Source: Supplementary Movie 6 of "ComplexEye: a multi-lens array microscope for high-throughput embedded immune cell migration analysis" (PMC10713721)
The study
The authors build a microscope with 16 small glass lenses that films many wells of a multi-well plate at once by moving the optics under a stationary plate. They use it to measure the migration of human blood neutrophils and to screen compounds for effects on it.

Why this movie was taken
Most assays in the paper use stimuli dissolved in the medium; this one uses a solid source. Neutrophils freshly isolated from healthy donors were plated in a 96-well plate. Heparin beads, incubated for 2 hours with either 100 µM fMLP (a formylated bacterial peptide known to stimulate neutrophils) or 1x PBS and then washed twice, were added. Left panel: fMLP bead; right panel: PBS control bead. Imaging is bright-field, in greyscale, with no fluorescent marker. One frame was taken every 8 s for about 1 hour; the clock is printed at lower right. Scale bar 50 µm.

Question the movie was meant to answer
How do neutrophils move and behave around a bead loaded with fMLP, compared with a control bead?

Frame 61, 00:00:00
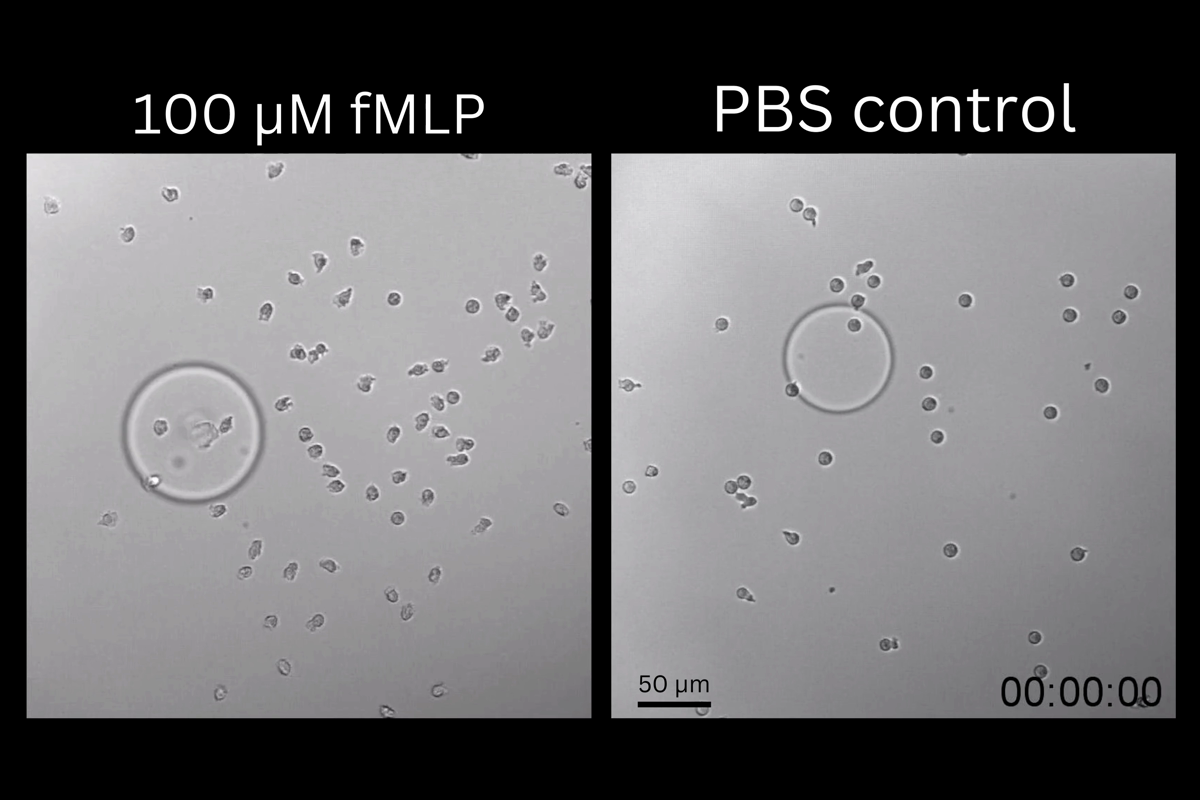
Human neutrophils, short-lived blood cells that hunt bacteria, are resting on the well floor around a bead that either carries the bacterial peptide fMLP or was soaked in PBS. From other work, neutrophils sense fMLP mainly through the G-protein-coupled receptor FPR1. Gi signalling through PI3K and Rac then drives branched actin at the front, while RhoA and myosin II contract the rear. Peptide leaking from the bead should form a gradient that cells can climb, and arriving cells may recruit others by releasing LTB4. The experiment asks whether a solid source attracts cells, or merely makes them more motile.

The neutrophils near the fMLP bead are already activated: most are elongated or irregular, with ruffled protrusions, and only a few remain smooth and round. Most PBS neutrophils are round, about 10 µm across, with only a few bearing a small protrusion. This suggests that fMLP had probably reached the cells before filming began, although handling could also contribute. Recruitment is not yet evident: the fMLP-side cells are scattered, with no consistent orientation toward the bead. A few cells, one broadly spread, lie within its outline, but PBS cells touch their bead too, so contact alone could be chance. The fMLP field also started with more cells, so raw counts cannot be compared.

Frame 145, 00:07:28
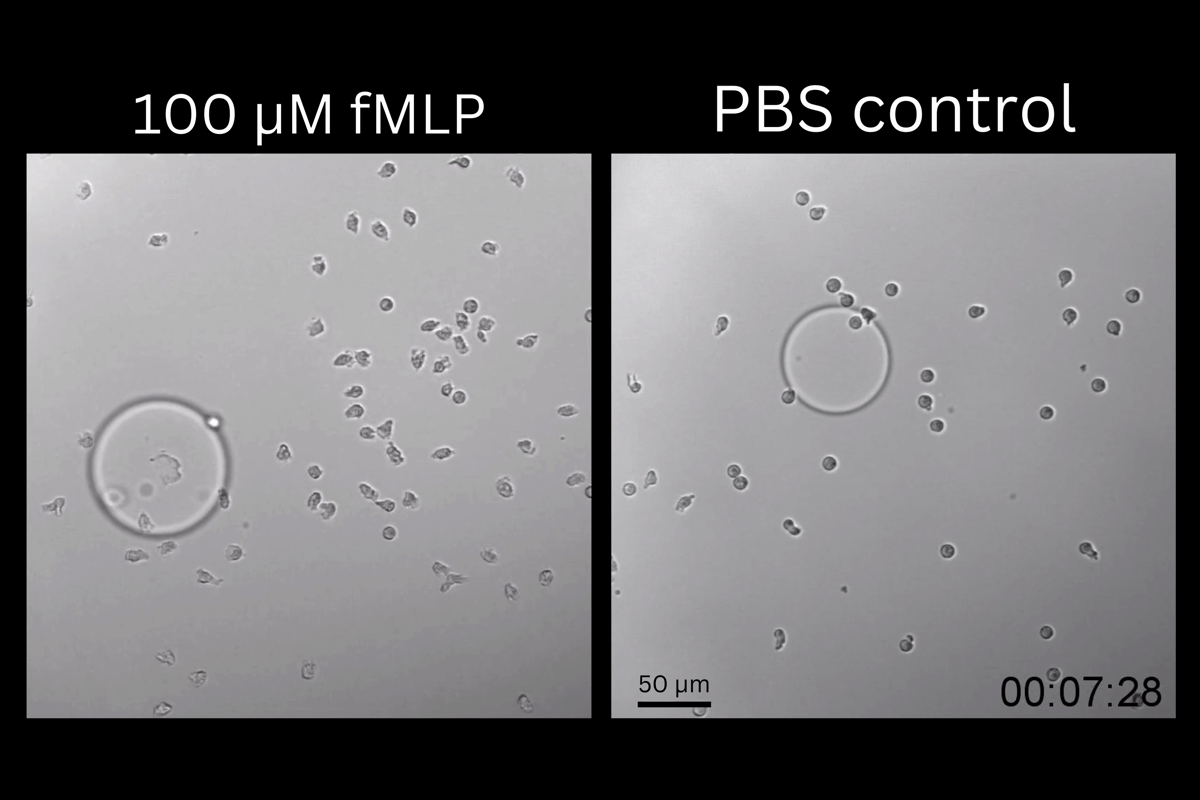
The fMLP-exposed neutrophils are crawling vigorously but are not yet gathering on the bead. Most keep changing shape and shifting position, while a few round cells stay almost still. The large group beside the bead remains loose and does not advance on it, although some cells linger along the bead's edge and far side. This fits chemokinesis so far. The gradient may be too shallow, or the receptors close to saturation.

The fMLP bead itself ends about 33 µm away, after irregular steps that sometimes reverse, while a motionless round neutrophil keeps its place. One broadly spread cell stays under its centre, resembling frustrated phagocytosis, since the bead is far too large to engulf. A second neutrophil beneath it reaches the trailing edge, brightens as it leaves focus, and ends up attached outside the rim; an out-of-focus body on the bead shifts in the direction of travel. Both fit cells held on a rolling bead, although they could be climbing it. Neutrophils may tug it, but fluid flow remains possible; a loose speck also drifts about 12 µm.

The PBS bead barely moves. Most control cells stay round and near their starting places, but several polarize and a few crawl, showing some baseline activation.

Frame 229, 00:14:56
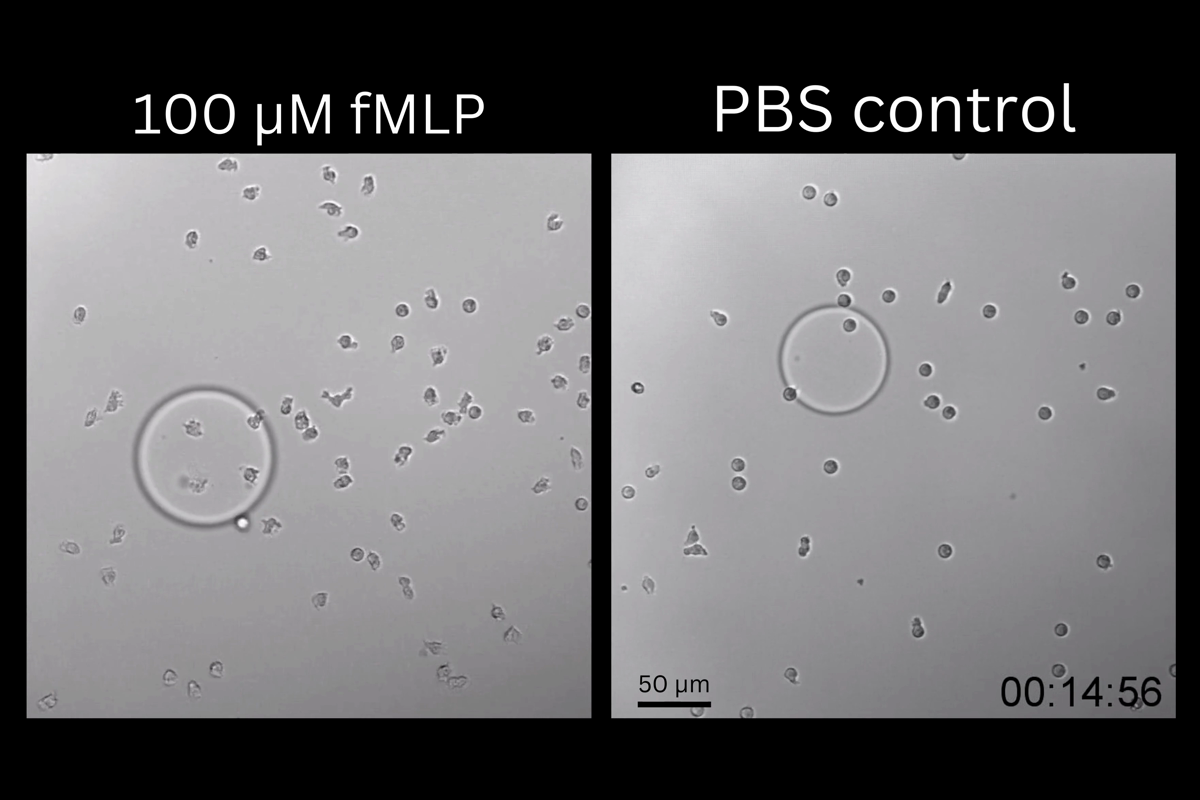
The fMLP-exposed neutrophils now give a first hint of directed approach. A loose group of three or four closes on the bead's near side at roughly 5 to 8 µm/min, mostly while the bead is nearly still, so bead travel does not explain this. Individual identities are uncertain, and many other cells scatter elsewhere, so chemokinesis still dominates and mass recruitment is absent.

The bead shifts about 30 µm toward the large cell group, mostly in the first four minutes, then nearly stalls. The bright neutrophil on its leading rim passes inside the outline and comes into focus beneath, joining two others that spread, press together and regroup, probably gripping the bead through β2 integrins. An out-of-focus body on the bead moves forward while the bead travels and holds its place when it stalls. Both fit a rolling bead carrying attached cells. The body outpaces rolling, though, and finally moves to the rim while the bead is nearly still, so it probably also crawls. The stall may mean that cells are pulling against one another.

PBS neutrophils mostly stay round around a stationary bead. A few polarize and crawl, and one seems to leave the bead's rim, so contact alone does not hold it.

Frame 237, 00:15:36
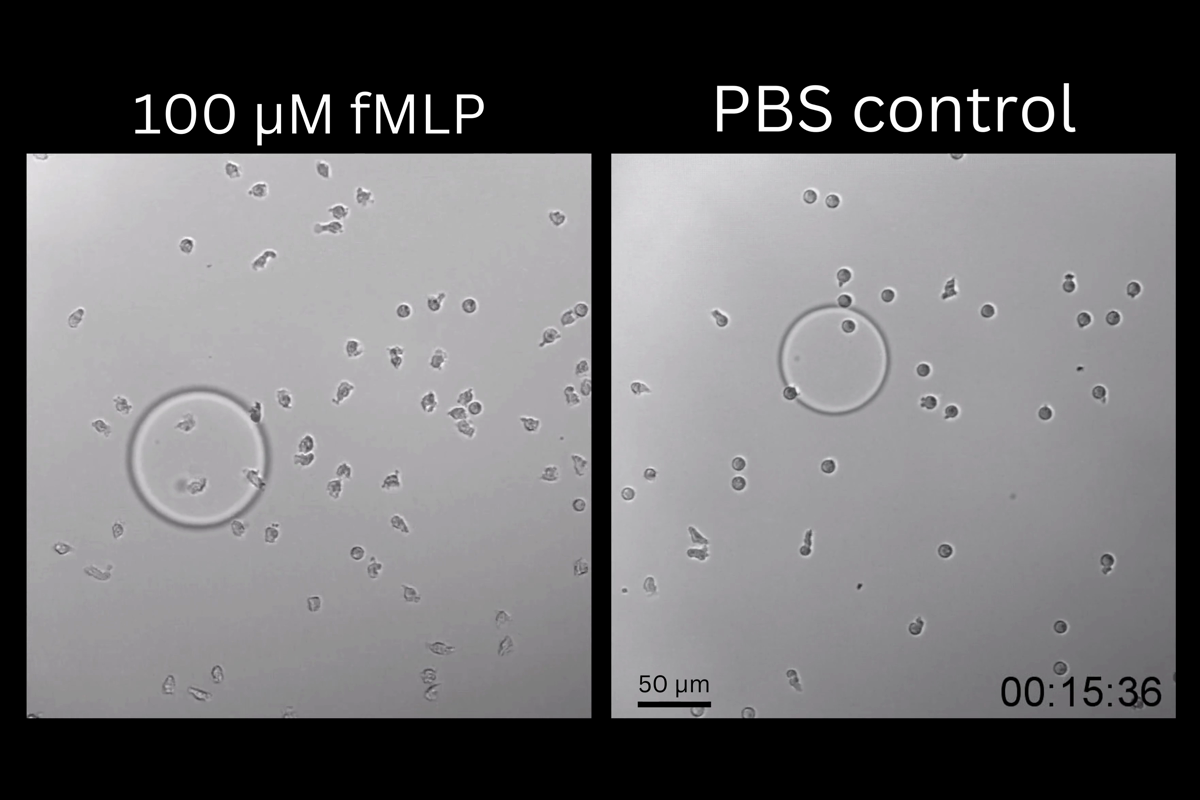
The fMLP-side neutrophils keep migrating, but the approach reported last time does not continue. The leading pair travels about 15 µm in 40 s past the bead, along its side rather than toward it, and a neighbour stays roughly in place. The earlier closing may therefore have been a chance stretch of wandering. Two cells on the opposite side do move several micrometres toward the bead, while others move away, so there is still no shared direction.

The near-stalled bead creeps about 4 µm back, away from the large group. The upper cell beneath it shifts with it, the lower stays put, and a rim cell stretches outward. Unequal grip and pulling among attached cells could explain this small reversal, though force is not measured.

Beside the bead, a branched neutrophil gathers into one elongated body, consistent with one front winning over competing protrusions.

In PBS, one round cell flattens and polarizes within 16 s, but most stay round around an immobile bead.

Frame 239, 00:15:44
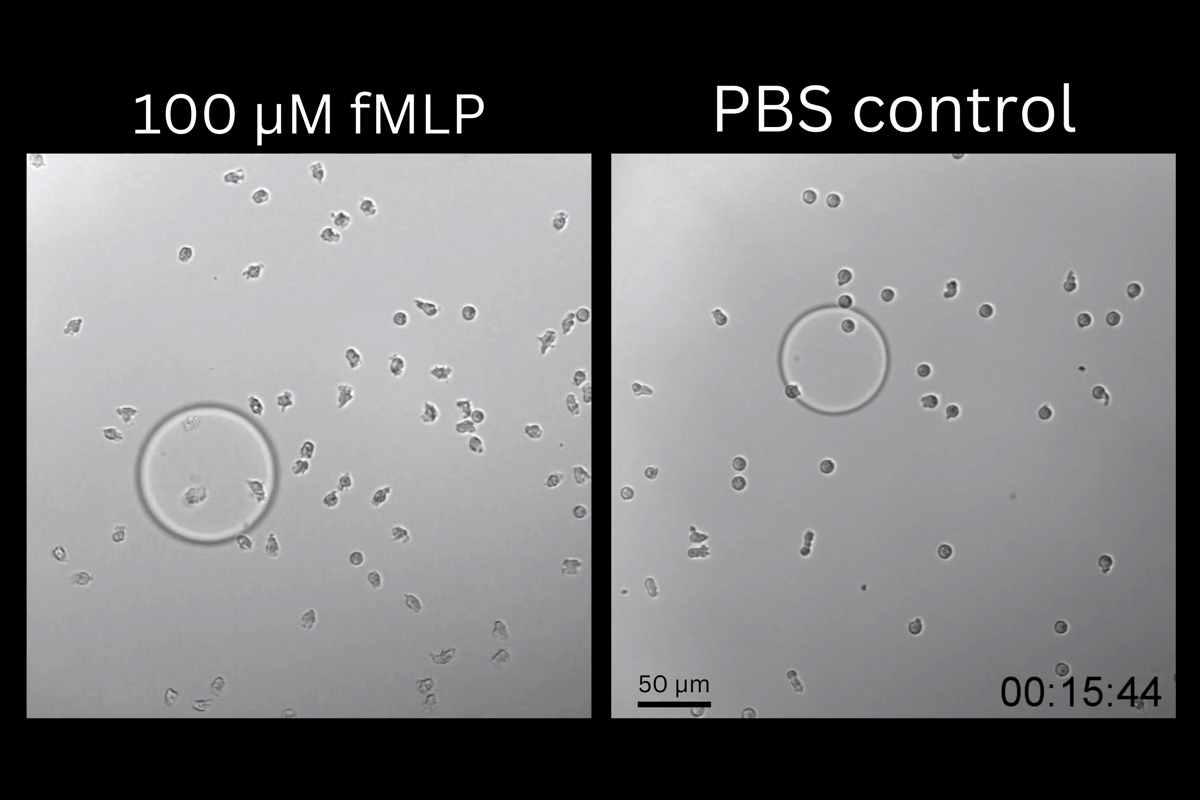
The fMLP bead lurches about 12 µm in 8 s, ending its near-stall. Even the motionless round fMLP-side neutrophils shift about 5 µm the same way, and floating or loose debris somewhat more, while the PBS field stays put. A shared displacement like this points to a brief flow or a field offset, not crawling. The bead still outruns its neighbours by roughly 9 µm, faster than neutrophils usually crawl, so fluid drag or sudden release of a cell grip is likelier than steady pulling. This weakens my earlier traction explanation for the bead's travel.

The bead slides past its upper cell, now thin and flat near the edge. The lower cell spreads wider, while a cell that had hugged the rim is left outside it, probably detached.

The fMLP-side neutrophils remodel within this single interval: one retracts a knobbed extension and a bent cell compacts, consistent with fast actin turnover and myosin contraction. No collective approach appears, and most PBS cells remain round.

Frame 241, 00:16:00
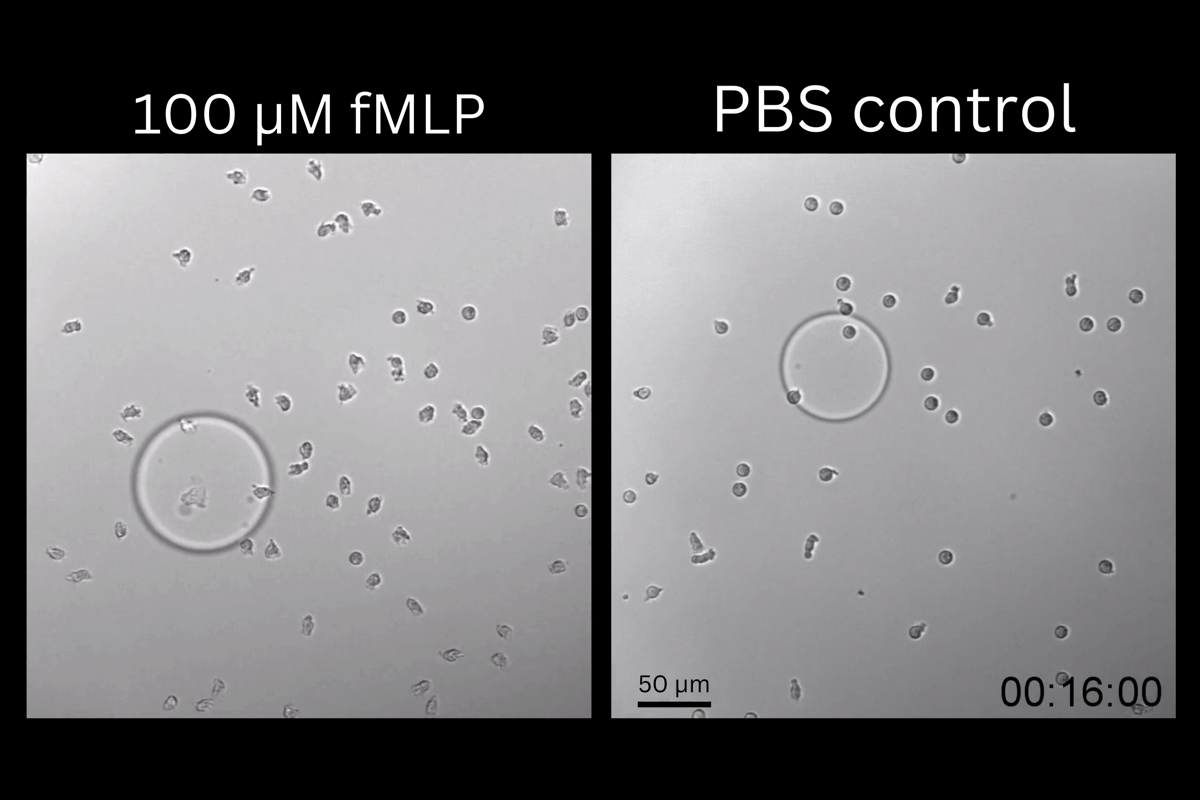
The fMLP bead keeps moving after its lurch, now independently of the field: it travels about 6 µm away from the large cell group while round fMLP-side neutrophils stay put. The upper cell beneath it shifts less, in the same direction, and brightens at the edge as it leaves focus, while the lower cell spreads; a third moves oppositely and now straddles the rim. Cell pulling is possible again, but settling or rolling after a released grip fits equally well.

Cells on either side of the fMLP bead move both toward and away from it, so directed recruitment is still absent. One round cell farther off puts out a protrusion.

PBS neutrophils show their baseline activity: three near the bead retract protrusions and round up, while others, including one on its rim, extend thin ones. These brief protrusions produce little crawling.

The PBS bead and cells share a shift of nearly 5 µm, a field offset of the same size and direction as the one on the fMLP side a moment earlier, and the fMLP-side cells have not returned. The earlier shared shift was therefore an offset rather than flow. A small knock to plate or optics could explain both, and could have set a loosely resting bead moving without any cell.

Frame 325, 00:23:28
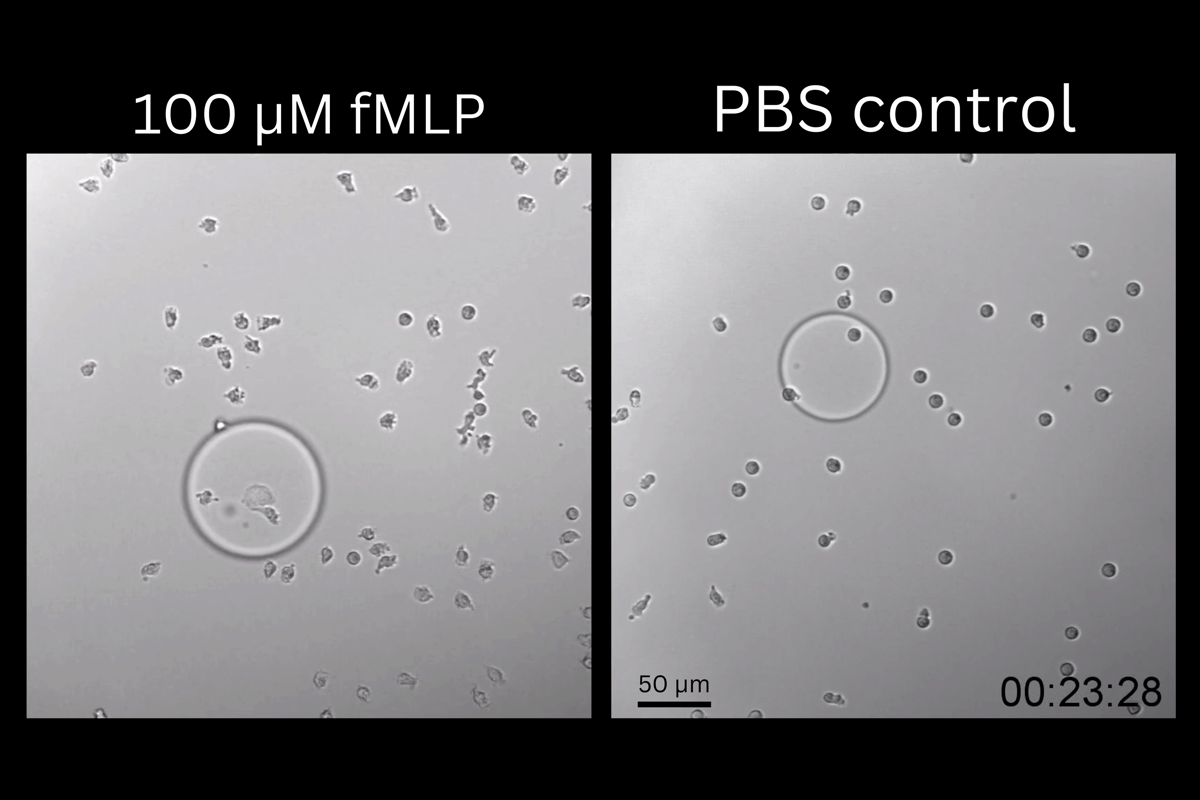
The fMLP bead now travels with a neutrophil beneath it, so cell traction regains support as one cause of its movement. Over about 7.5 minutes this cell flattens and stretches along the bead's main direction of travel, staying near its centre as both move a net 35 µm toward the large group. The net speed is a crawling speed, and round neighbours stay put, arguing against a shared displacement; but the bead also takes 7–8 µm steps within about 10 s, too fast for steady crawling.

A second neutrophil comes under the leading edge, mostly because the bead moves over it. It rounds up against the stretched cell, then spreads within about 10 s into a broad, thin sheet, consistent with frustrated phagocytosis. Another crawls in from the trailing rim. The cell that brightened at the edge stays attached outside the rim to the end of the interval, the longest hold so far. An out-of-focus body keeps nearly its place on the bead, but if it lies near mid-height, rolling would hardly move it.

Several neutrophils collect loosely ahead of one bead edge, but others form a chain well away from it. Cell-to-cell signals such as LTB4 could contribute, as could chance.

The PBS bead stays fixed, and most control cells remain round, with only a few crawling.

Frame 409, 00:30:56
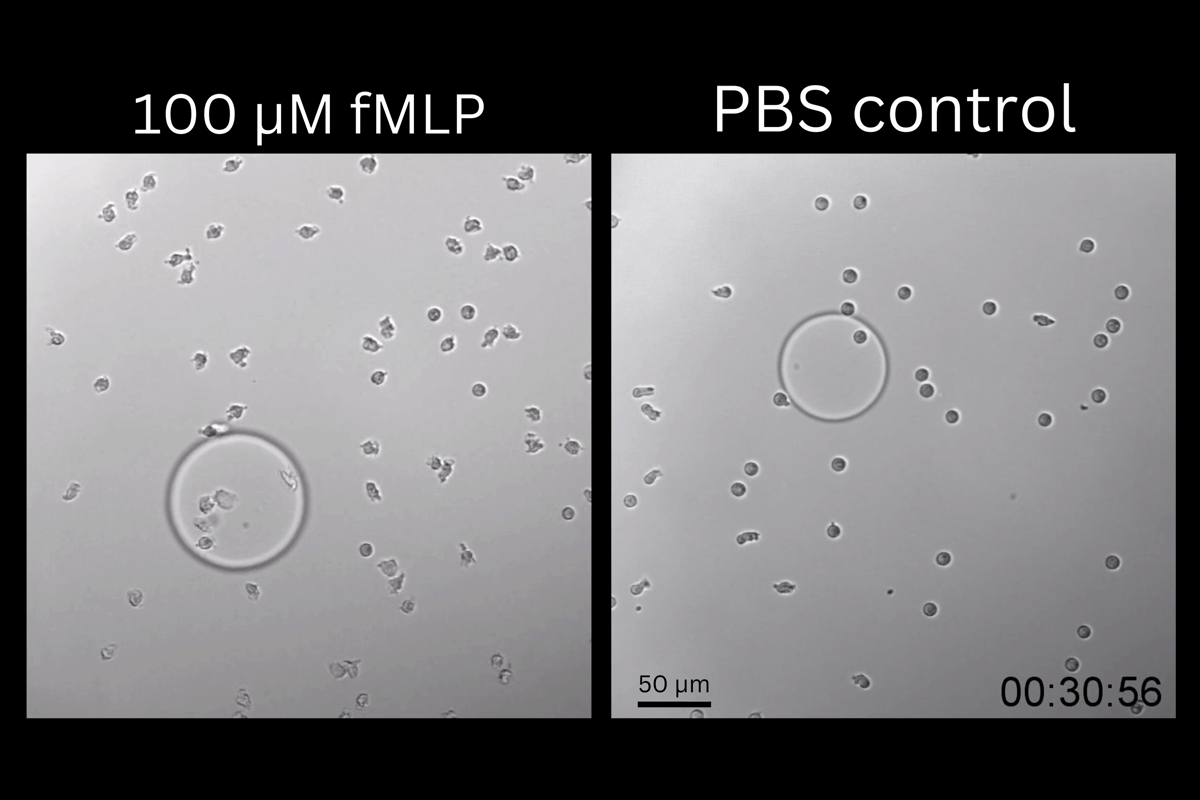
The fMLP bead is again accumulating neutrophils on its underside. About five cells lie within its outline, up from three at 23:28, though a similar number gathered there between 11 and 14 minutes. At least one enters from the rim while the bead barely moves, so it crawled in. Most gather on one side beside the broadly spread cell, which becomes more compact. Another crawls across to the opposite edge, thins and brightens, probably as it leaves the floor for the bead's flank. A bright body also occupies its earlier rim site almost throughout. Surface-bound peptide and adhesion could be retaining these cells, though some may simply be lingering.

The bead first stalls, then moves about 20 µm in under three minutes, toward the side where its cells gather, then partly returns. Unequal pulling fits this, but a released grip remains possible.

Farther out, the loose group near the bead and the distant chain both disperse, weakening the case for LTB4-driven swarming. Recruitment remains local.

The PBS bead stays still. A cell within its outline remains round throughout, so contact alone does not trigger spreading.

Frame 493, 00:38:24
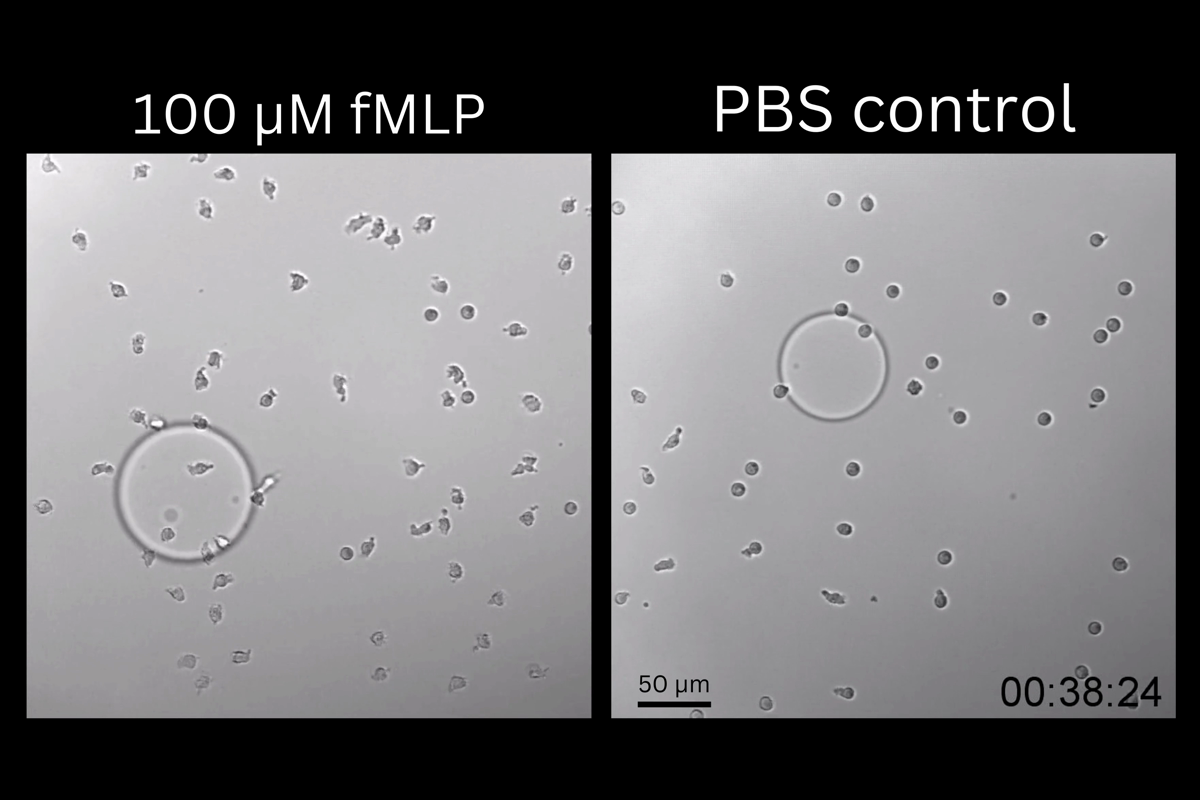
The fMLP bead's neutrophils shift from its underside to its edge. About five remain beneath for most of the interval, but at the end only two lie well inside the outline while several ring the rim. The thin cell that had crossed to the opposite edge becomes a bright, elongated body that projects outside the rim and stays attached for about seven minutes. Another bright body keeps its earlier rim site, and more appear at the end, probably neutrophils attached to the bead's flank above the focal plane. Holding on to peptide-coated matrix would explain this.

The bead wavers through the first six minutes, then travels about 27 µm away from the large group in 80 s, roughly 20 µm/min. Two cells beneath hardly move, so it passes over them rather than being carried; rim cells could be pulling, or a grip may have given way. The projecting body lies on the trailing side, where rolling would lift it.

Just outside the bead, neutrophils within 30 µm of the rim rise from about three to about six in the last few minutes, a first local crowding, although the moving bead helps make it. Farther out they keep wandering without converging, still mainly chemokinesis. The PBS bead stays fixed, and most control cells remain round.

